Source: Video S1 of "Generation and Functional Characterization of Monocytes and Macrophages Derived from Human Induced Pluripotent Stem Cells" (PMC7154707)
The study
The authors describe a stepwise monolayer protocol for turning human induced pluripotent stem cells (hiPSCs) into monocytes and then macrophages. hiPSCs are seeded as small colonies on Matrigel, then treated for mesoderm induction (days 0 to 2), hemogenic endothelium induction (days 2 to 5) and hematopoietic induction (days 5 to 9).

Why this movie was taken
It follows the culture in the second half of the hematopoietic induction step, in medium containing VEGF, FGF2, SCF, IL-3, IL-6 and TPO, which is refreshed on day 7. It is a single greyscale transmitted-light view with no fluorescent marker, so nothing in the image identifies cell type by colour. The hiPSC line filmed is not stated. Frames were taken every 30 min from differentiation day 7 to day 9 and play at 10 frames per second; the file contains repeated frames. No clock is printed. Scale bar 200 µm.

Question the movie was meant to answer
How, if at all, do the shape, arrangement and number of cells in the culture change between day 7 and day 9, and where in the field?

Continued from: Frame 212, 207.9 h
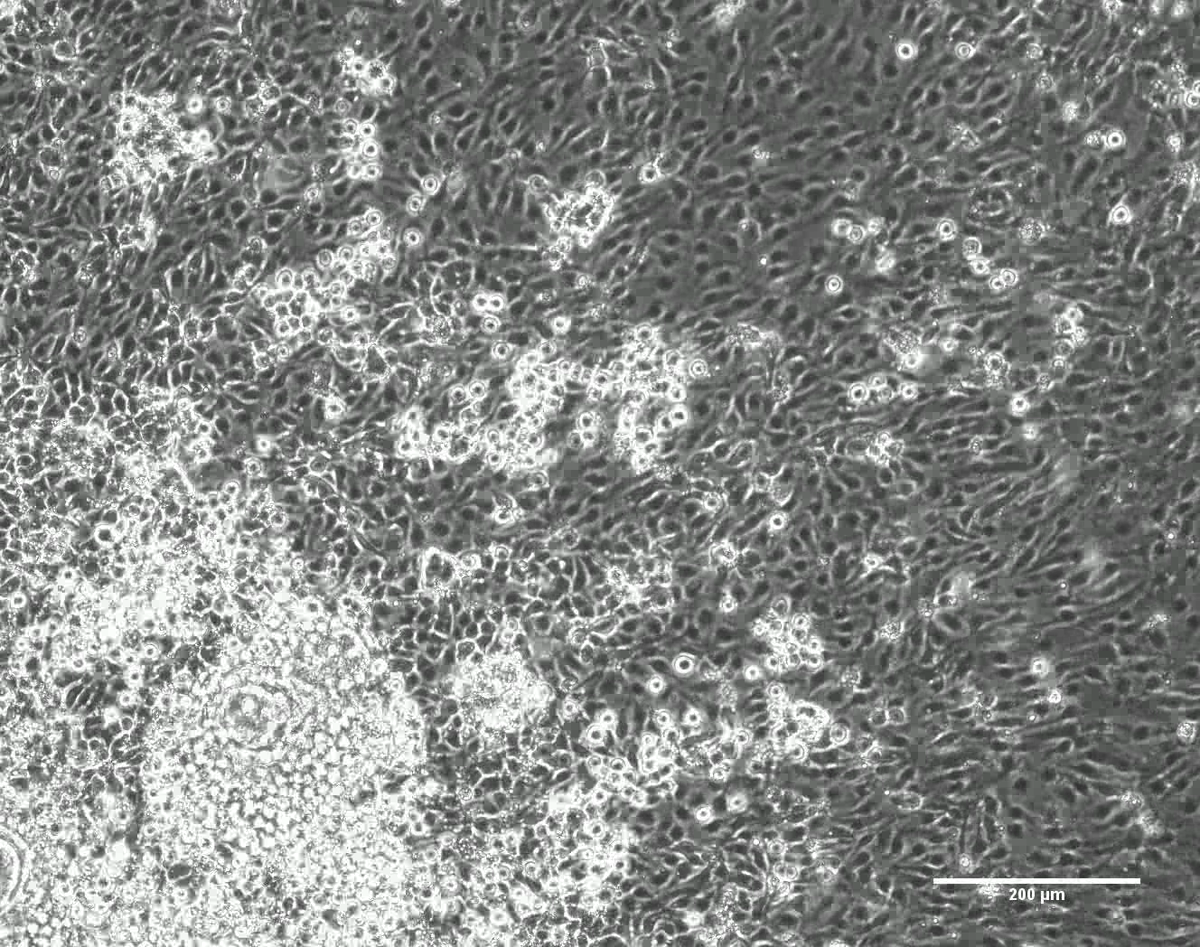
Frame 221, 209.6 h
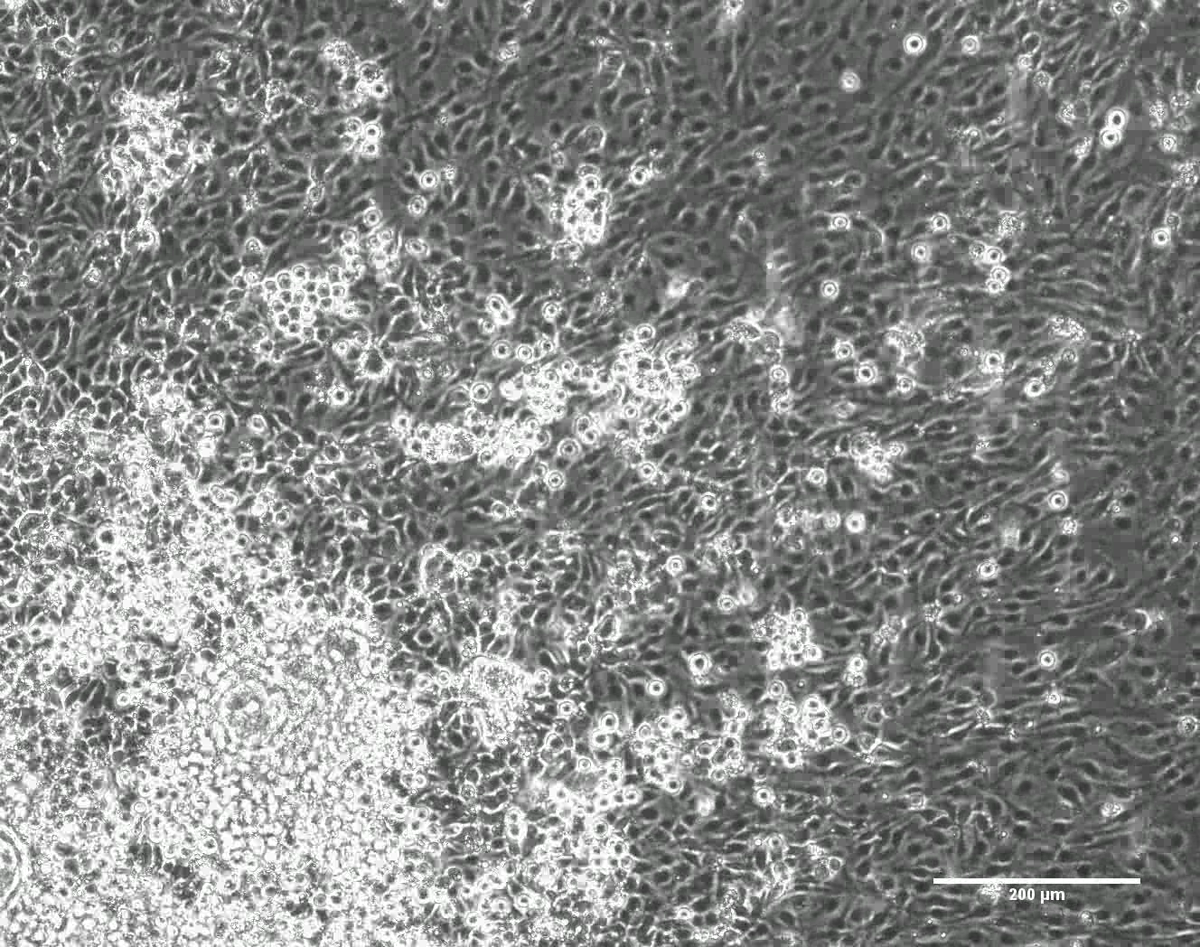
Loose round, hematopoietic-like cells now appear to settle back onto the layer as well as lift from it. In the sparse outer zone, two blurred bodies at 207.9 h give way by 208.4 h to crisp spheres close by, which then hold nearly the same places to 209.6 h. Because the spindle cells are sharp both before and after, settling is likelier than focus alone. An empty space above the sheet therefore does not prove permanent release.

The short row along the spindle cells scatters by 208.4 h, so it was a brief encounter rather than a growing cluster. Elsewhere, a new sphere at 208.8 h has a close neighbour by 209.2 h, through division or arrival.

Contacts remain reversible: the band beyond the core splits into two lobes around 208.8 h and rejoins by the end, while the outlying group again closes its gap. The core stays in place, and the former dome has not reopened; their blurrier final outlines probably reflect focus.

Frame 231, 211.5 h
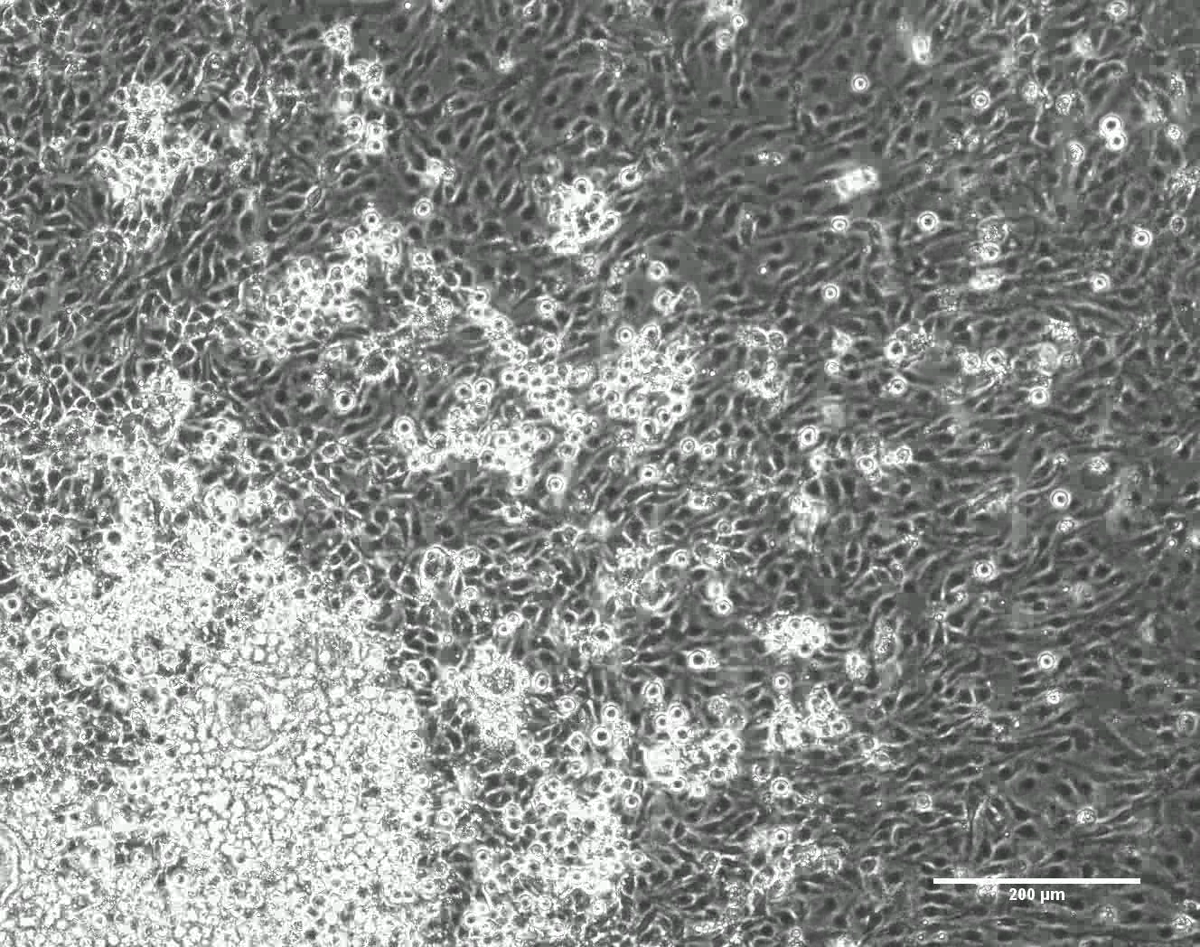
Round, hematopoietic-like cells are spreading across the space between existing groups, so contacts made in one place are being traded for new ones. The band beyond the core opens from about 210.5 h into irregular lobes, and spheres along its inner side form a loose chain toward the neighbouring patch. Respacing or local rounding up explains this more easily than division in so short a time. On the core's outer flank, a strip meanwhile packs into a grape-like mass, and a small group beyond it tightens by 210.5 h, so dispersal is still not a shared, one-way step.

In the sparse outer zone, a sphere in the middle blurs at 210.1 h and is gone by 210.9 h, as expected if it lifted before leaving. By 211.5 h a blurred pair appears above sharp spindle cells, fitting loosely held cells drifting over the sheet, though dying cells are possible. Several other spheres and the touching outer pair stay nearly in place.

The core keeps its concentric outlines, but its surroundings do not stay as they were: round cells now cover almost all of the strip between it and the second dense mass, hiding the polygonal layer. The former dome remains a closed granular mound.

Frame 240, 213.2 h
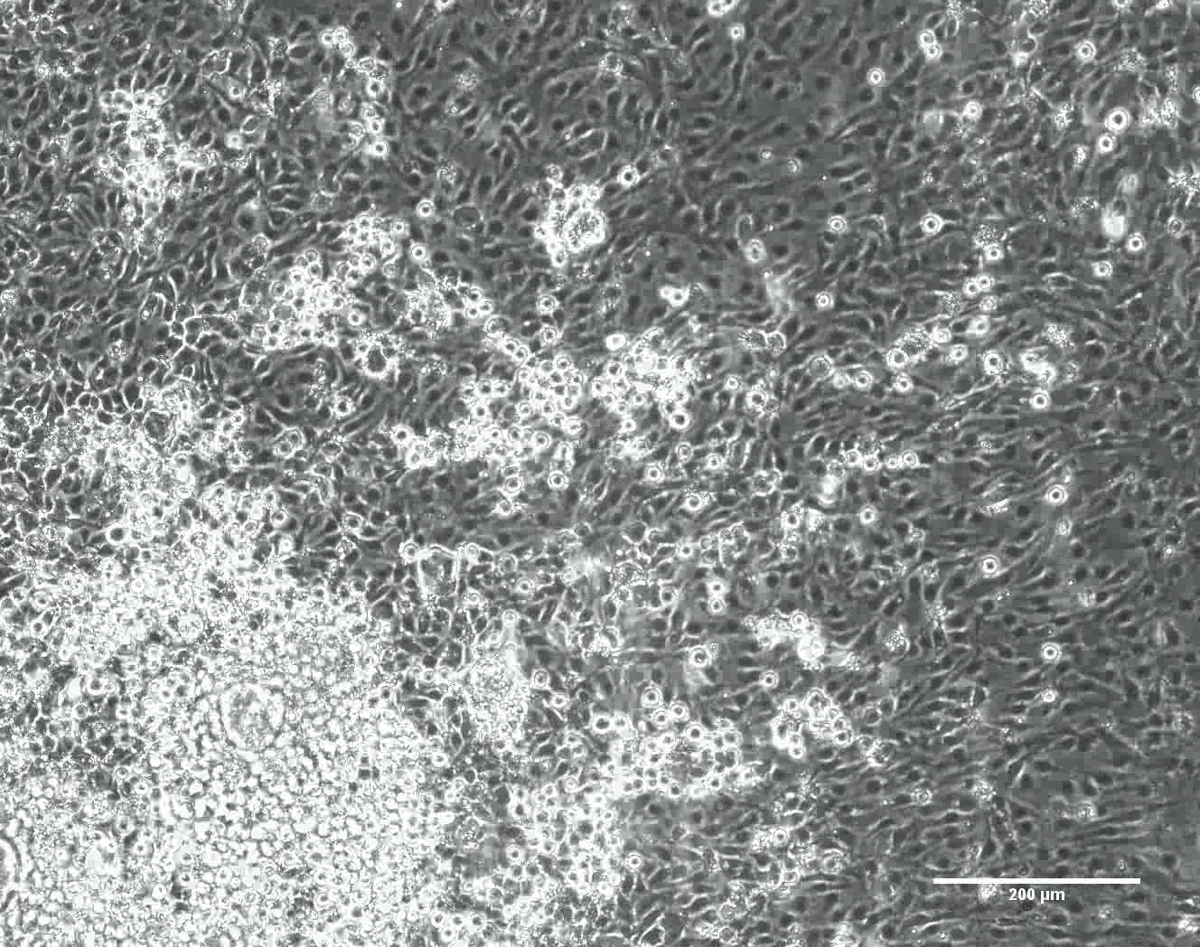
The round, hematopoietic-like cells in the sparse outer zone are now on the move, lining up while others are displaced above the sheet, as expected if their hold on the layer is weak. Their positions change little until about 212.2 h. A short row then extends along the spindle cells, and an oblique chain of spheres fills in nearby by 213.2 h, too fast for repeated division alone, so cells are probably gathering or settling.

The blurred bodies over the layer hold their place until 212.6 h, are smeared at 213.0 h and are gone from there by the end. A sphere and a blurred body then appear closer to the main clusters, possibly the same cells. The touching outer pair finally parts, so its contact too was reversible.

On the core's outer flank, the grape-like mass loosens from 212.6 h into a broader group, undoing its recent packing, while the outlying group becomes ring-like again. The core keeps its internal outlines, while round cells spread from its flank over about half of the polygonal gap toward the former dome. Coordinated release is still not visible.

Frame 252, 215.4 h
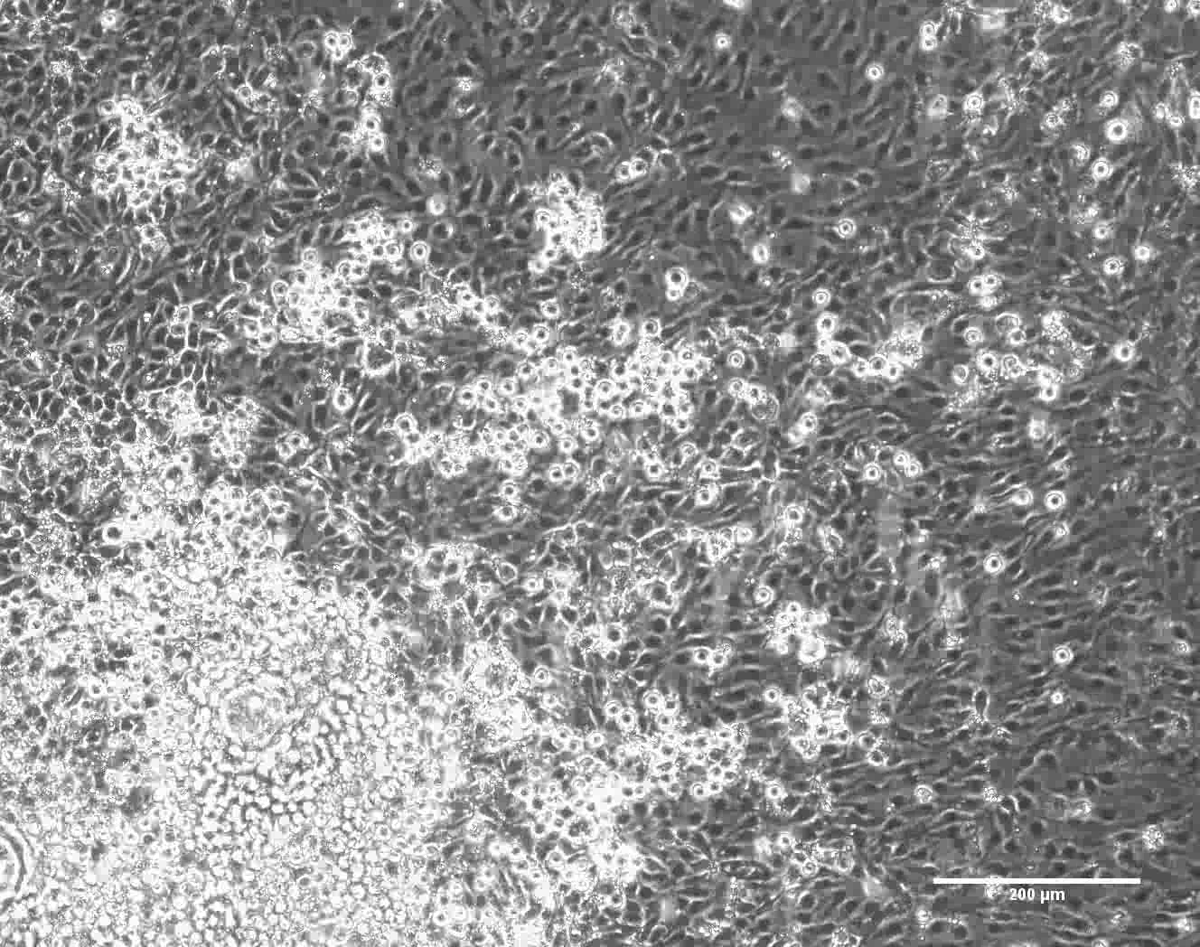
Round, hematopoietic-like cells are again trading contacts, with local regrouping but still no coordinated release as day 9 approaches. The two lobes beyond the core join into a nearly continuous band by 215.1 h, and the outlying group closes its gap by 213.9 h and stays compact. In the sparse zone the opposite happens: the short row along the spindle cells dwindles to a close pair, while the oblique chain breaks up, a tight trio appears at its inner end by 214.3 h, and a curved chain has formed there by the end. This again fits weak, reversible adhesion.

In the middle zone, a touching pair becomes one sphere by 214.7 h. That sphere blurs at 215.1 h and is sharp again nearby at 215.4 h, so it was raised or shifted rather than lost; its partner probably left, though re-spreading or death is possible. Several isolated outer spheres barely move, so tethering remains uneven.

The core's round cells show clearer gaps from 214.3 h, suggesting loosening at its surface, though focus may contribute. Round cells now fill most of the polygonal gap between the core and the former dome, so the two nearly merge into one carpet.

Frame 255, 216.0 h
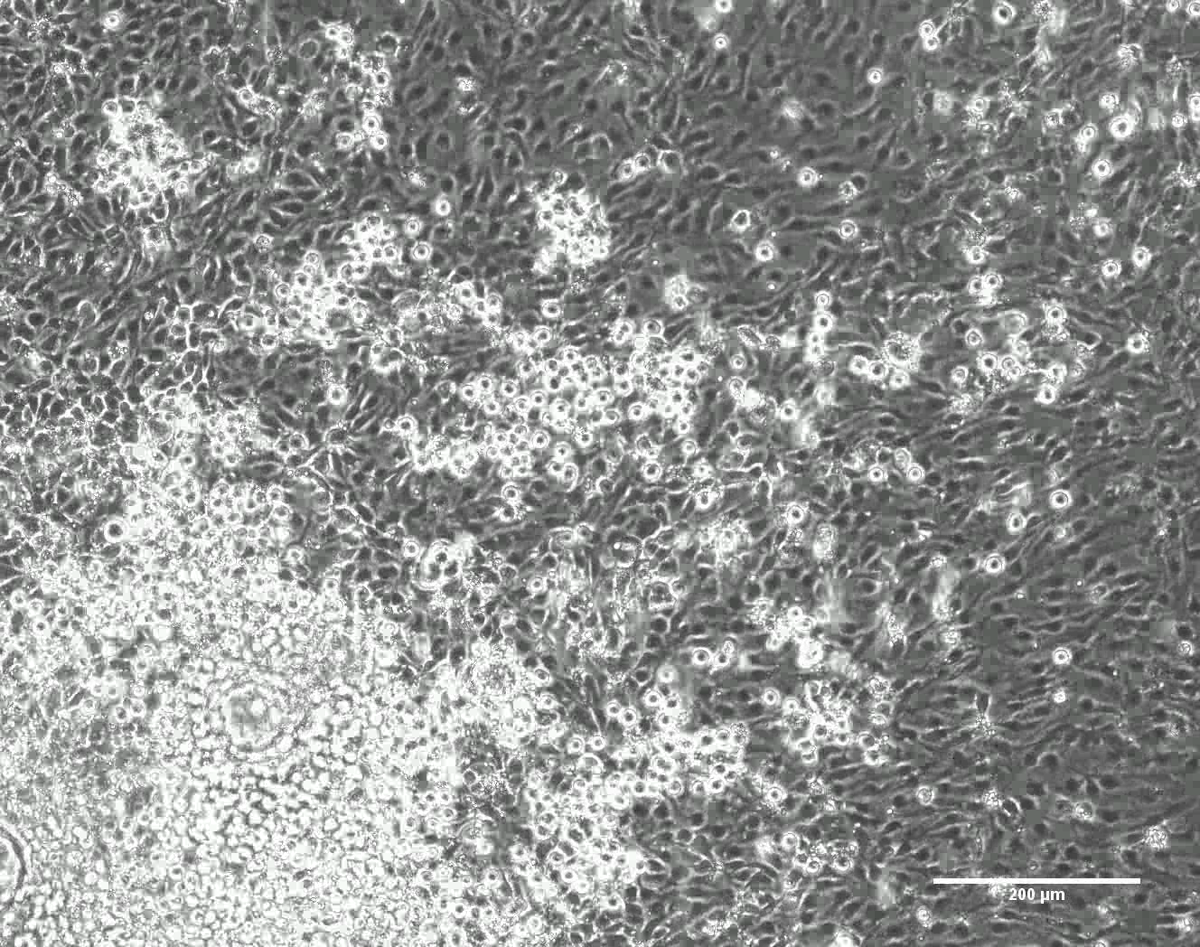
By the start of day 9, the round, hematopoietic-like cells form a larger, loosely held population above an adherent layer that persists where it can be seen; there is still no mass release. In the last recorded step, the sparse zone's curved chain breaks into a short column and a separate group around a granular body, again showing brief contacts. Three blurred bodies give way to crisp spheres at nearly the same places while the spindle cells stay sharp, which fits settling, though a small focus shift could help.

In the middle zone, a lone sphere disappears from beside a small clump that also loses some distinct members; new blurred bodies nearby suggest drift. Farther out, a touching pair is replaced by a granular body, consistent with death or departure.

The core keeps its inner outlines but is now part of a much wider carpet of round cells. Across two days, dense round-cell cover of the field rises about 3.5-fold, from about 6% to about 20%, mostly around the core and in the clusters beyond it, while isolated spheres in the sparse outer zone go from about 5 to about 40. Local emergence, division and settling probably all contribute, but blood identity remains unproven without markers.

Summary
This hiPSC-derived culture works as an adherent layer that gains round cells locally and holds them loosely. In a similar monolayer protocol, grape-like clusters appear from about day 6 and floating CD34/CD43-positive cells gather around colony-like regions by day 8 (PMC6062919), which fits what is seen here, though no marker confirms it. At 168 h the layer is nearly all flat, grading from a piled-up core through polygonal cells to spindle cells, with a few small round-cell clusters. These clusters persist past 174 h, too long for ordinary mitotic rounding. Isolated round cells become commoner from about 180 h, and by about 183 h some sit blurred above the outer layer. Some appear to divide while round, near 185 and 188 h. From about 198 to 216 h clusters repeatedly pack, open and exchange cells, single spheres multiply in the outer zone, and round cells spread from the core over the neighbouring polygonal layer. A dome or rosette beside the core closes at about 200 to 201 h. Outer spindle cells persist, and no mass release is seen.

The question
The movie answers clearly that shape, arrangement and number change, but only partly how. Dense round-cell cover of the field grows steadily from about 6% to about 20%. The gain is greatest around the core, where the strip leading to a second dense mass at the field's edge goes from almost bare of round cells to fully covered, mostly between about 197 and 208 h, and the gap toward the former dome fills mainly after 205 h. The clusters beyond the core grow into broad bands. Isolated, well-separated spheres in the sparse outer zone rise from about 5 to about 40, first near 180 h and most strongly after 200 h. The spindle layer there keeps its elongated, aligned form. Much of the polygonal layer near the core becomes hidden, so its fate is unknown. Counts are minimum trends, because packed cells and changing focus hide many. The movie cannot separate emergence, division and arrival, or prove hematopoietic identity.

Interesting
First, round cells build up at lasting foci. Several clusters present at 168 h lie at or near the sites of the main bands at 216 h, and the core is the largest focus. These may be local hemogenic niches or clonal patches, or simply places that trap cells; I am moderately sure of the pattern and unsure of the cause. Sparse lineage labelling with live CDH5 and CD43 staining would test it.

Second, single round cells seem to persist, move and pair up without spreading. Two that touch at 168 h part to about 40 µm and stay round for many hours. In the outer zone two lone spheres become touching pairs, at 185.2 h and by 189 h, and both pairs remain round. Division of round progenitors is likely, but arrival of a second cell is possible. A nuclear reporter with imaging every few minutes would decide.

Third, round cells bind each other reversibly, and some apparently settle back onto the layer, as near 208.4 h. This could mean weak integrin- or selectin-type adhesion. I am fairly confident of the regrouping, less so of the settling. Tracking labelled cells through focal stacks, with adhesion-blocking antibodies, would test it.

Fourth, the dome or rosette does not broadly reopen after about 201 h, although a small, variable darker centre can be seen. Fluid loss, wall contraction or crowding could each explain this. I am fairly sure of the closure but not of the cavity. Confocal stacks with junction staining, a luminal dye and myosin inhibition could distinguish them.

